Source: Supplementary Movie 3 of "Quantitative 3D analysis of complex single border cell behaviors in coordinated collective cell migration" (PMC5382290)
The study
The authors film border cell clusters in live, isolated Drosophila egg chambers by confocal microscopy, and build software that segments and tracks every cell and nucleus in 3D. A cluster is a central pair of polar cells surrounded by border cells, migrating between nurse cells towards the oocyte.

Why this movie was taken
It is one of a pair chosen to compare ways a cluster can move. It is a computer reconstruction, not raw fluorescence. The originals had a membrane marker (PH-GFP) and a nuclear marker (histone-RFP) in the cluster cells. Each colour is one cell's identity; the darker bodies inside are nuclei. The yellow line is the polar axis, through the mass centres of the two polar cells. The lighter grey area may be the plane perpendicular to it, but the caption does not say. The white box frames the volume; the small inset is another view. Labels give time points 1 to 40; stacks in the study were 1–1.5 min apart. No scale bar.

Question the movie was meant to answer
How do the cells and the polar axis move relative to each other and to the whole cluster over time?

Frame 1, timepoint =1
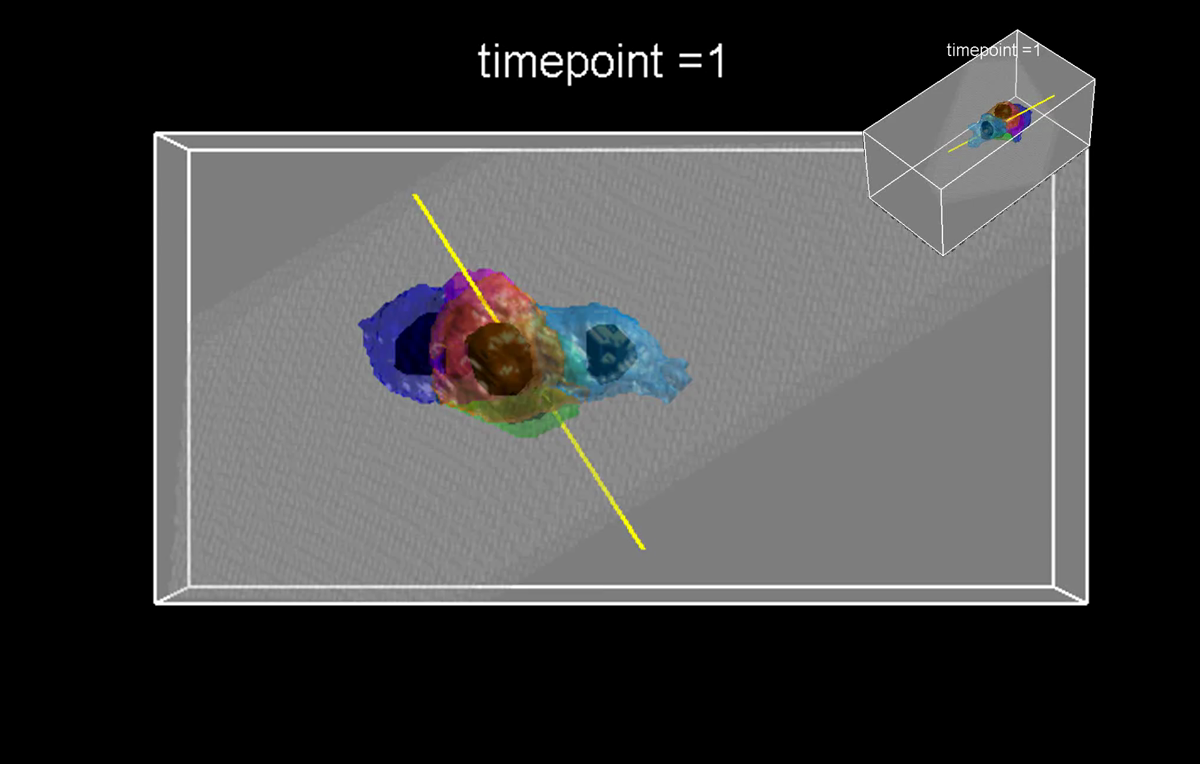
A border cell cluster is a small group of epithelial cells that leaves the anterior follicular epithelium and squeezes between the nurse cells to reach the oocyte. From other work, the two central polar cells are not themselves migratory: they secrete Unpaired, which keeps JAK/STAT signalling on in the surrounding border cells and so keeps those cells motile. The border cells read oocyte-derived ligands through the receptors PVR and EGFR, activate Rac most strongly at the front, and pull on nurse cells through E-cadherin. Because the polar cells are carried by their neighbours, the line through them can reveal whether the cluster glides with a fixed orientation, tumbles, or lets its outer cells exchange places around the core.

At this moment the cluster is elongated and polarised. One end cell tapers away from its nucleus into a short, blunt, ragged-tipped extension, probably a leading protrusion, although direction cannot be known until the cluster moves. The cell at the opposite end is rounder, with only a small point, and several cells overlap tightly between them. The polar axis lies oblique to the cluster's long axis in this view, so the polar pair is not simply lined up front to back.

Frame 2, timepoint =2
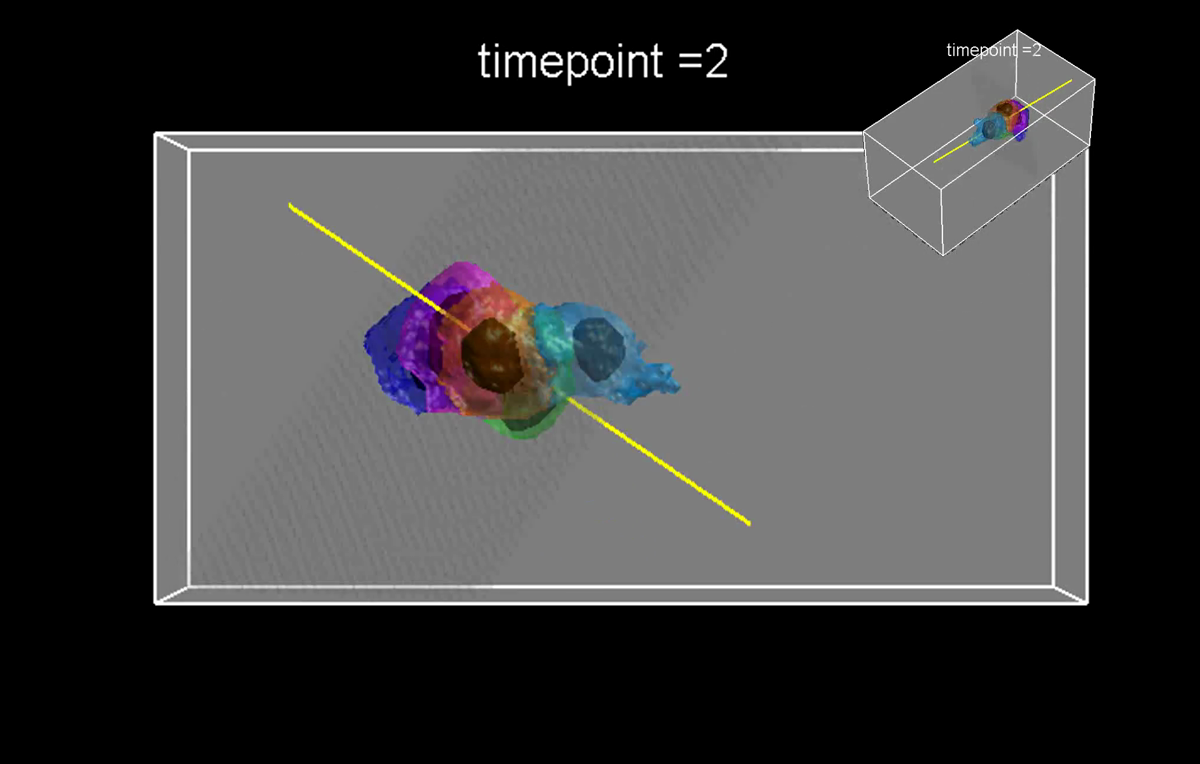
The core of the cluster reorients while the group stays in place. In one step, probably 1–1.5 min, the polar axis swings by roughly 20° in this view, closer to the cluster's long axis, yet neither end of the cluster advances. The outer cells keep their order but shift against one another: a flank cell now covers much of the rounded end cell and its nucleus, and more of a cell shows between the central cell and the tapered one. This looks more like local shuffling than rigid tumbling, since the end cells barely turn with the axis. The polar cells are close neighbours, so a small push on one, or a small segmentation error, could swing the line this far.

The tapered cell's broad, ragged extension has narrowed into a finger without reaching farther, probably through actin remodelling or squeezing between nurse cells. It is not yet pulling the cluster forward.

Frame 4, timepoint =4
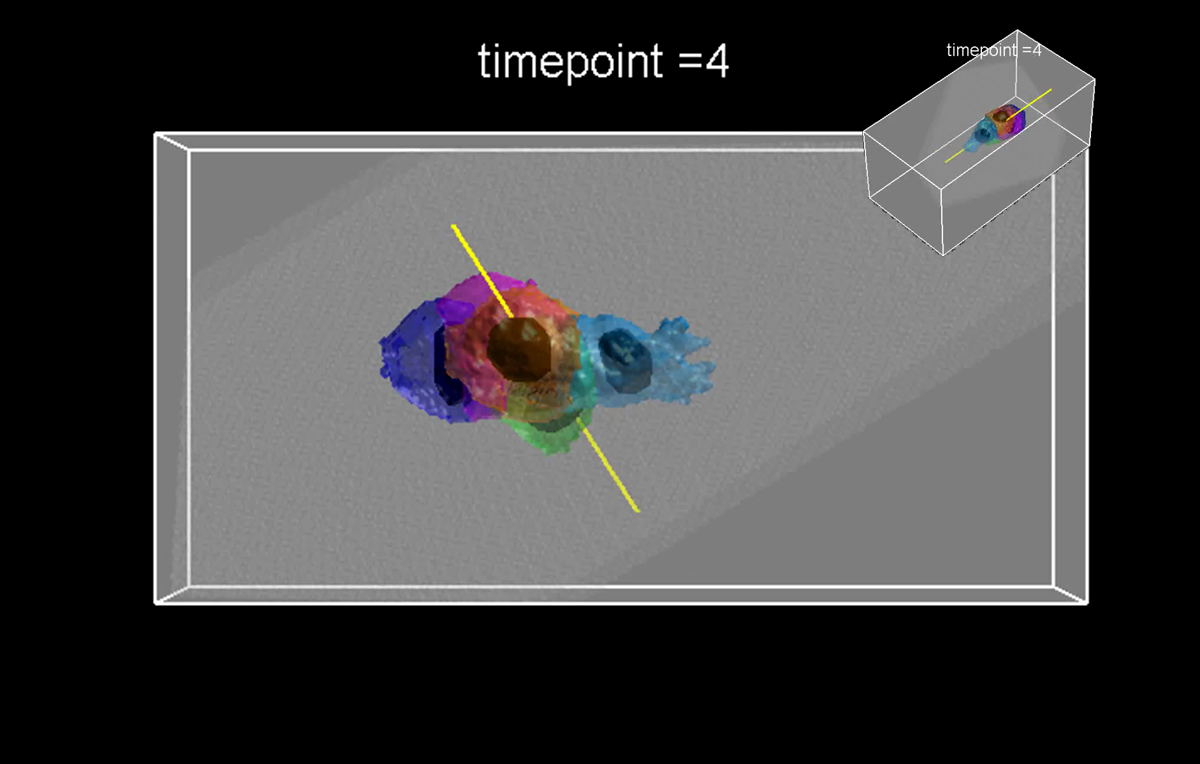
The cluster starts to move, and the tapered cell now looks like its leader. All the visible nuclei shift in that cell's direction by a bit less than half a nuclear width, with spacing nearly kept, so the cells travel together. The leader's single finger broadens into a forked, several-fingered front, suggesting renewed Rac-driven actin assembly; probably its grip on nurse cells helps pull the group. The opposite end cell first spreads backward, then rounds and draws forward, consistent with rear retraction, perhaps by myosin.

The polar axis turns back about 20° in this view, so the earlier swing toward the long axis was transient. It also tips into depth, by roughly 15° when both views are compared: the line foreshortens while the grey plane opens toward us. The outer cells keep their order without a matching turn, so the polar pair probably pivots a little within the cluster. The flank cell's cover over the rear nucleus is also gone, weakening my reading of shuffling as lasting rearrangement; segmentation error remains possible.

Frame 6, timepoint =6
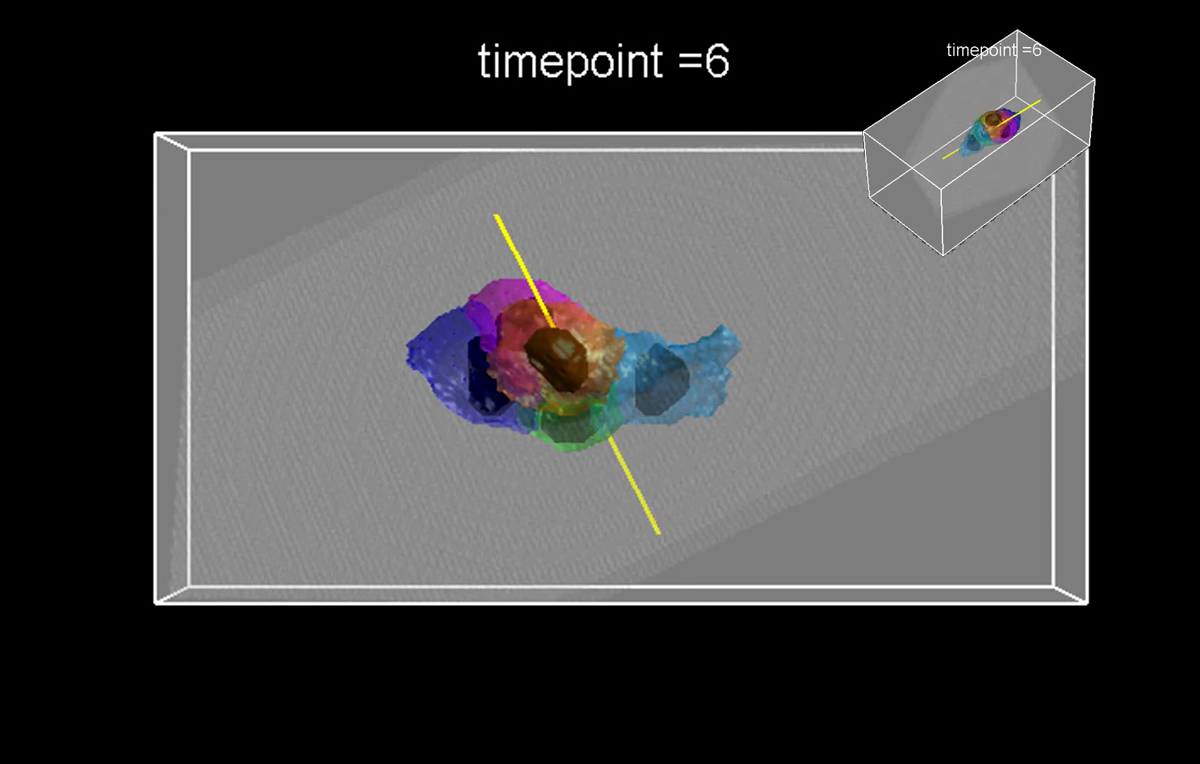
The cluster keeps gliding as a unit. The leader, central and rear nuclei each advance by roughly half a nuclear width or a little more at nearly constant spacing, and the outer cells hold their order. The leader's front gains less ground than its nucleus: it first tapers to a forked point while the nucleus moves up, then spreads again and sends one finger to the side. That fits a cycle in which a protrusion holds while the body is drawn up and actin then builds a new front, perhaps probing a junction between nurse cells. The rear cell's tail lags slightly and sharpens, probably because neighbours tow it through E-cadherin contacts.

The polar axis holds its direction in this view, turning only about 5°. Its depth tilt lessens and then largely returns, so the tipping I called a pivot at time point 4 looks more like wobble or poor depth resolution. Beside it, the central cell draws back from a neighbour's nucleus, so small local slippage accompanies the glide.

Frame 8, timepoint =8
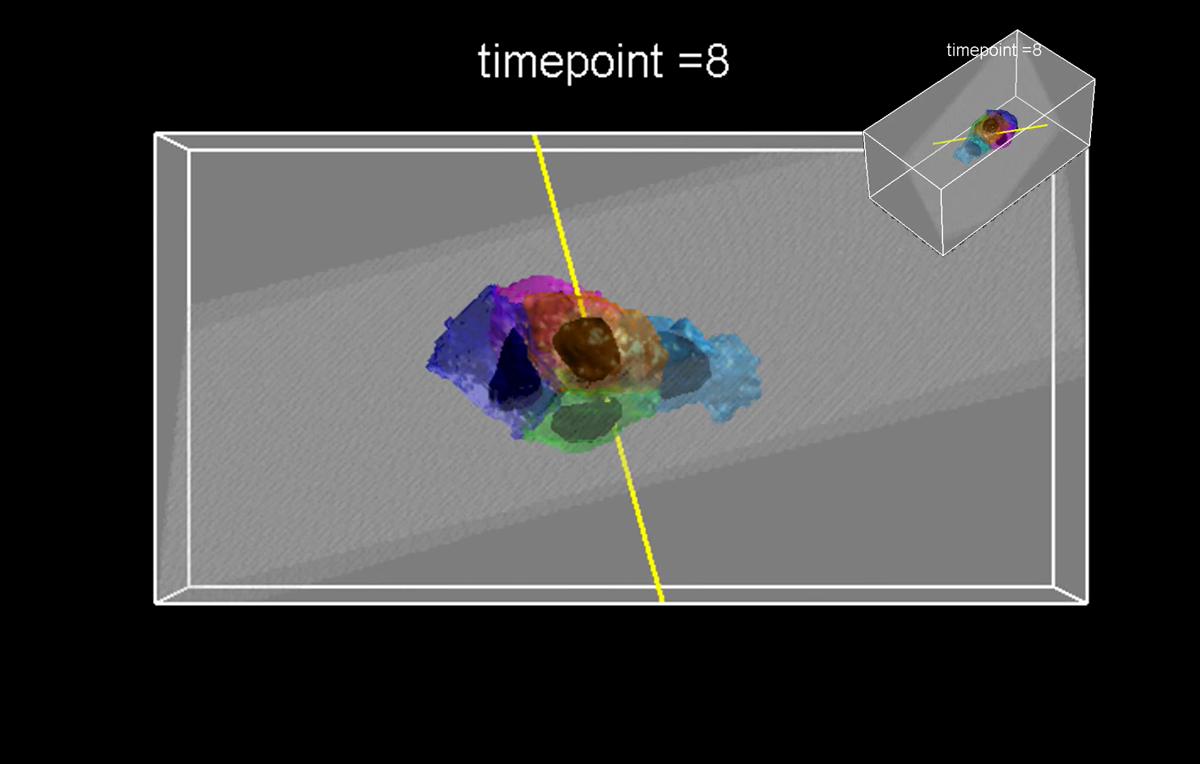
The cluster keeps advancing, but its middle now appears to roll about the direction of travel. The visible nuclei move forward by roughly a third to half a nuclear width, in two about equal steps. Meanwhile the polar axis turns steadily by about 12° in this view, becoming more crosswise to migration, and loses depth tilt as the line lengthens and the grey plane narrows. The flanking cells fit the same rotation: one exposes more of its face and nucleus while the opposite one slips largely behind the central cell. I called the axis changes wobble at time point 6, but this progressive turn shared with outer cells looks more like real rotation.

Front-to-back order holds, so the leader and rear cell have not swapped. The central cell slides over the leader's nucleus and uncovers the rear cell's, suggesting that adhesive contacts allow some slip. The leader withdraws its side finger and rebuilds a blunt, lobed front. Uneven traction against nurse cells could supply the torque, though this is a guess.

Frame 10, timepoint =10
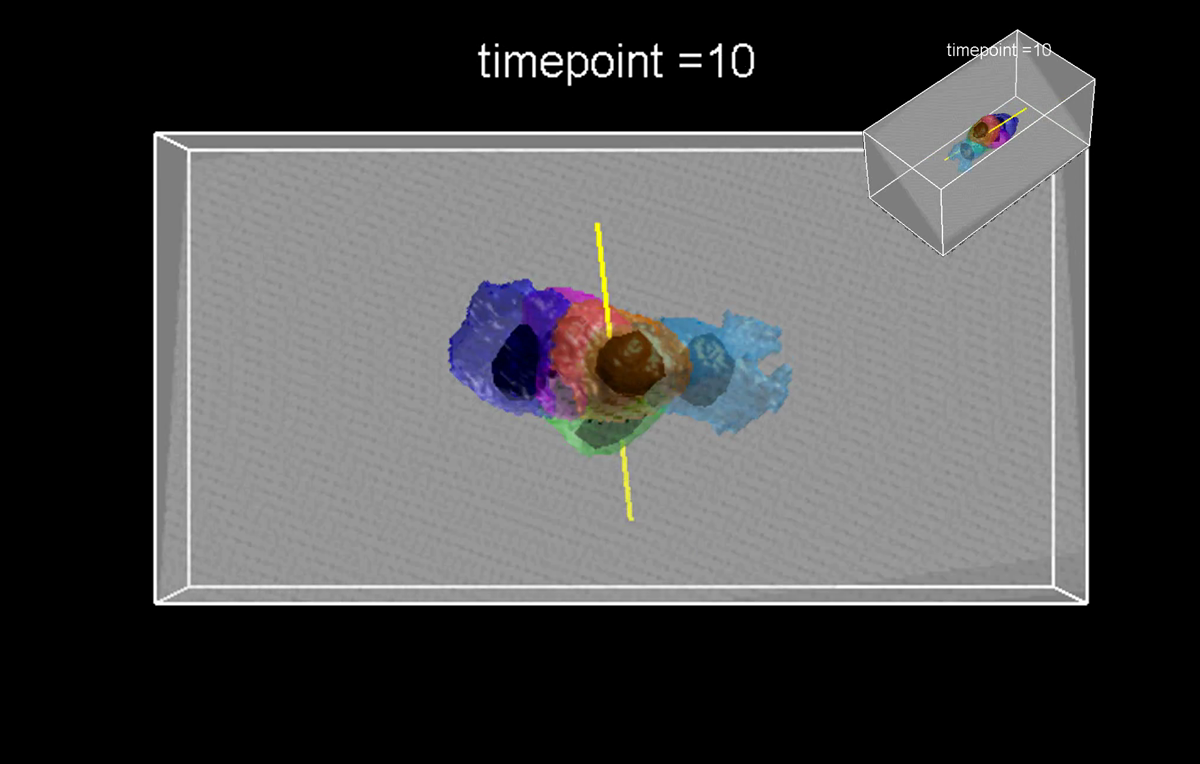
The cluster rolls back, so its core seems to rock about the direction of travel rather than turn steadily. The polar axis hardly changes in the first step, then tips into depth in the second, by roughly 15° when both views are compared: its line foreshortens and the grey plane opens across the volume, with about a 9° turn in this view. The central cell nearest us shifts sideways over the flank cell it had uncovered, as a reversed roll would predict. This corrects my time point 8 reading of sustained rotation, though an error in polar-cell depth could exaggerate the tipping.

Migration continues, but unevenly. The leader and central nuclei advance about half a nuclear width while the rear nucleus barely moves, exposing more of the cells between. The rear cell still withdraws its pointed tail into a blunt edge, probably through actomyosin contraction. The leader pushes forward and splits its front into two broad lobes, perhaps around an obstacle between nurse cells. Front-to-back order holds, so adhesive contacts allow stretching and slip without exchange.

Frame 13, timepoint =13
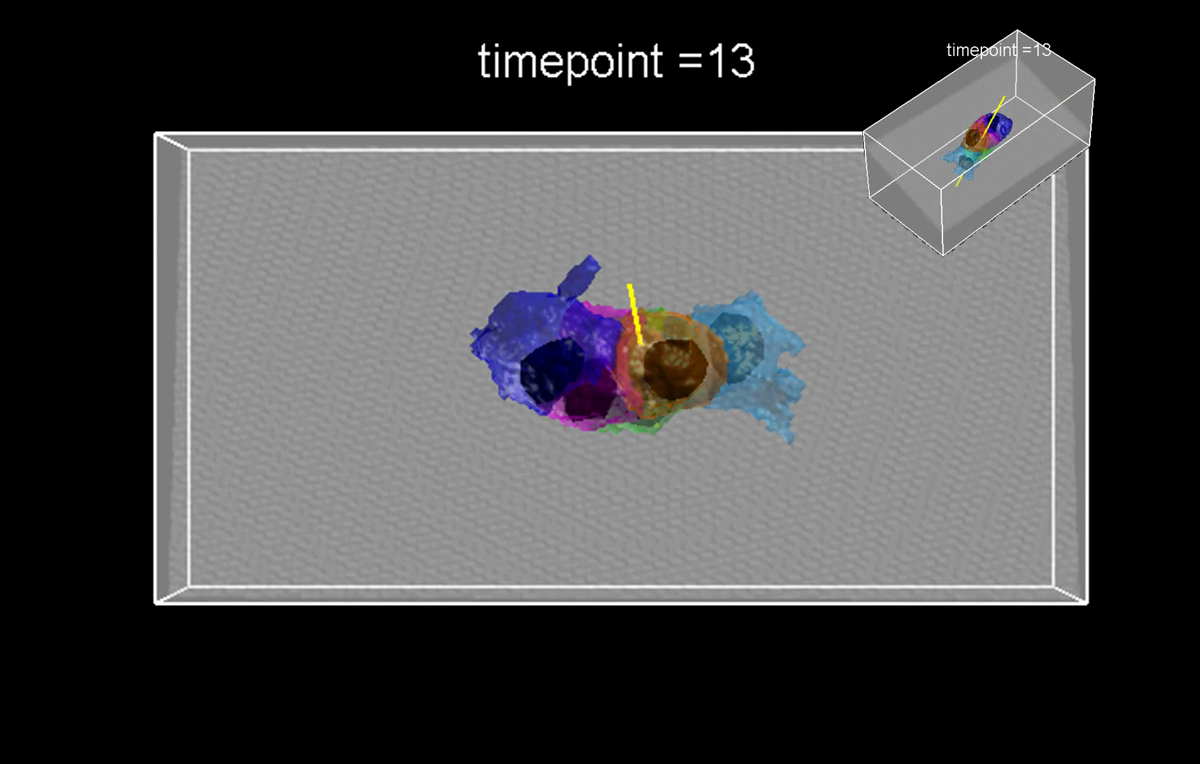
The cluster's core now makes its largest roll about the direction of travel. The polar axis briefly tips back toward the image plane, then swings steadily into depth until it points largely along our line of sight. The outer cells move with it: the flank cell slides beneath the central cell and begins to emerge on the opposite side, while another cell's nucleus comes into view beside the rear nucleus. This shared movement makes a polar-cell depth error unlikely as the main cause, so the rocking I described at time point 10 has given way to a larger turn.

The central nucleus advances about two-thirds of its width, closing on the leader's, whose front splays into two diverging prongs and stalls in the last step. The leader may be straddling a nurse-cell obstacle while followers press up behind. The rear cell extends a long side finger from an earlier bump, perhaps an exploratory protrusion that grips nurse cells and adds torque. Leader and rear keep their places.

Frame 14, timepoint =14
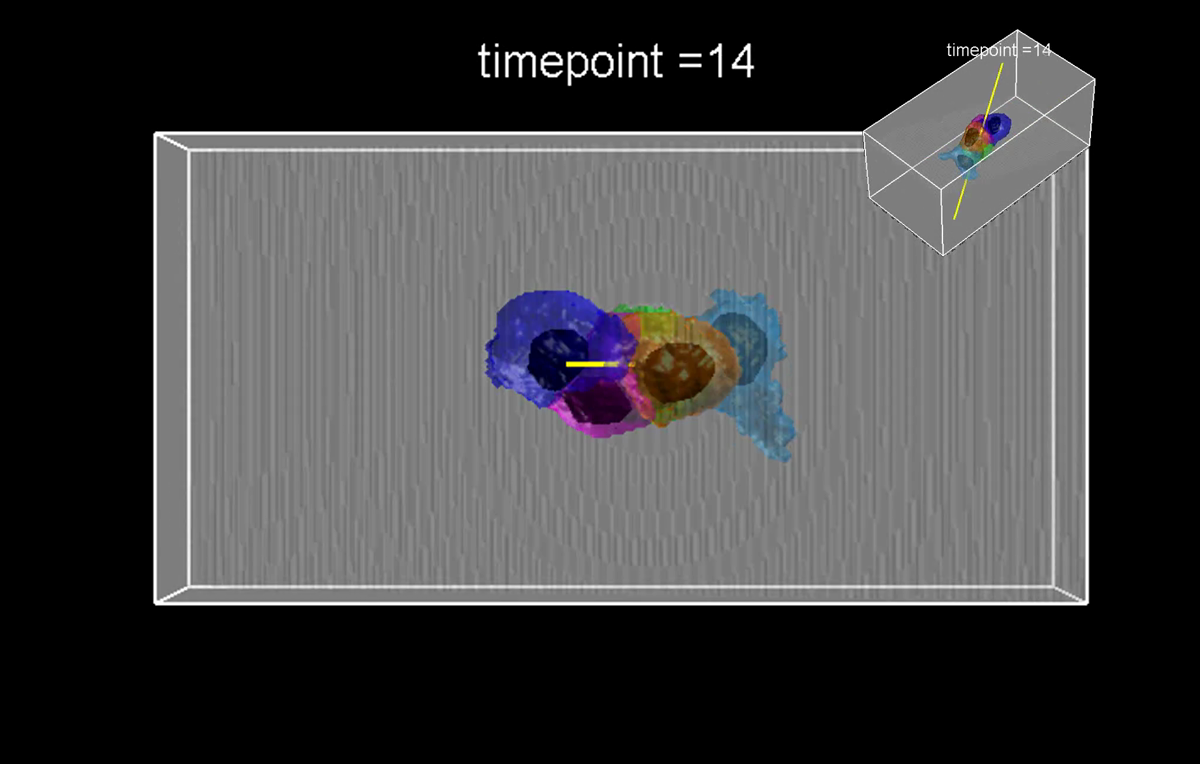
The polar pair tips again while the outer cells nearly hold their places. The short polar line swings by nearly a right angle in this view, from crosswise to along the cluster. With the axis pointing almost at us this exaggerates the turn, but the two views together still give roughly 25°, one of the larger single steps so far, and leave the near end leaning toward the rear. No comparable shift of the outer cells goes with it, so the large roll of the whole group has probably slowed and the polar pair is tilting against its neighbours; a small segmentation error in two such close cells could also do this.

Meanwhile the cluster shortens. The rear cell loses its long side finger in one step, rounds up and draws its back edge forward by about a quarter of a nuclear width, while the nuclei ahead barely advance. Such brief extension weakens my idea that this finger gripped nurse cells and added torque; it may have been a failed probe or a segmentation error. The leader pulls in the straighter of its two prongs and keeps the oblique one, slightly longer, as if choosing one path around an obstacle.

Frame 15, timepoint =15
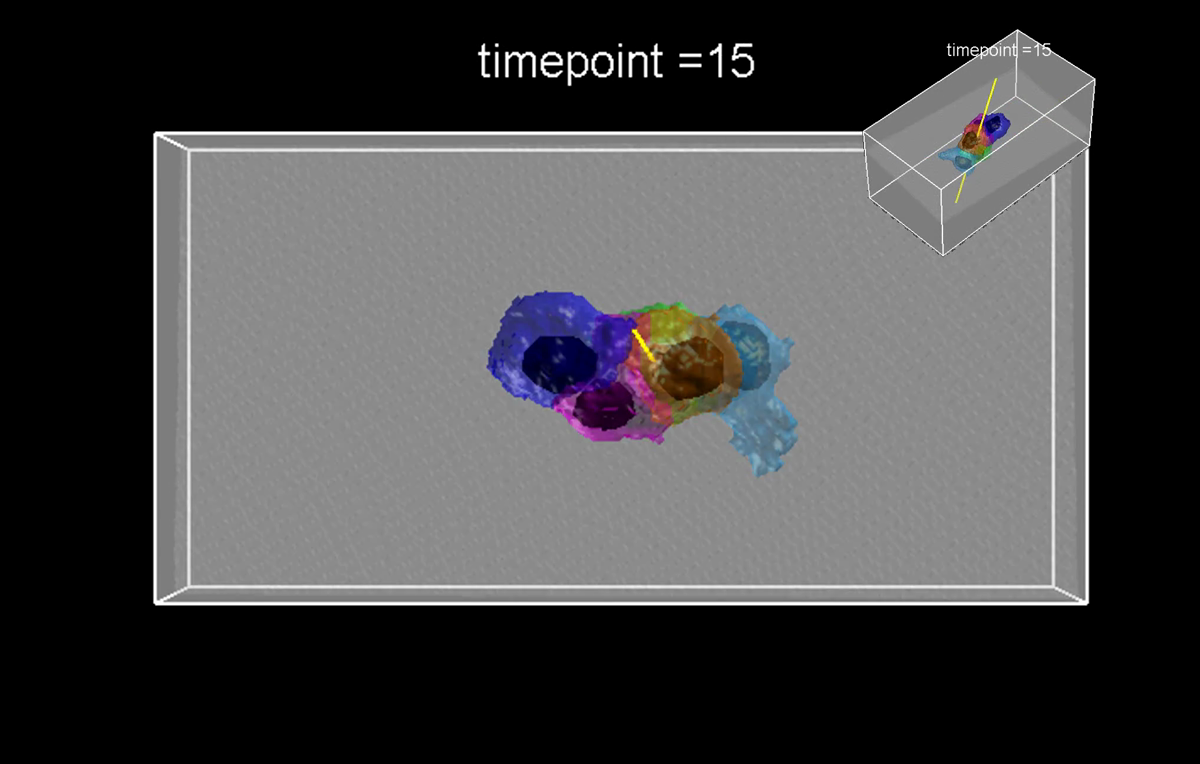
The polar pair loses the rearward lean it took at time point 14 and settles closer to our line of sight. The polar axis shortens to a stub and turns by about 55–60° in this view, but almost end-on that corresponds to only about 20° when both views are compared. It largely undoes the previous step, leaving the axis about 10° from its direction at time point 13, so that lean was a brief wobble or a tracking error. The outer cells keep their places, so their roll still looks nearly stopped.

The leader keeps its oblique prong and widens it from a narrow neck into a broad lobe, bending it farther sideways, while its opposite shoulder draws in. This supports my idea that one side is being favoured, probably by locally sustained Rac-driven actin assembly, but the lobe gains reach across the path rather than along it. The leader's nucleus hardly advances; the central nucleus moves up by about a sixth of its width and covers more of it, so the followers still press against a slow front. The rear edge barely moves, so its retraction has paused.

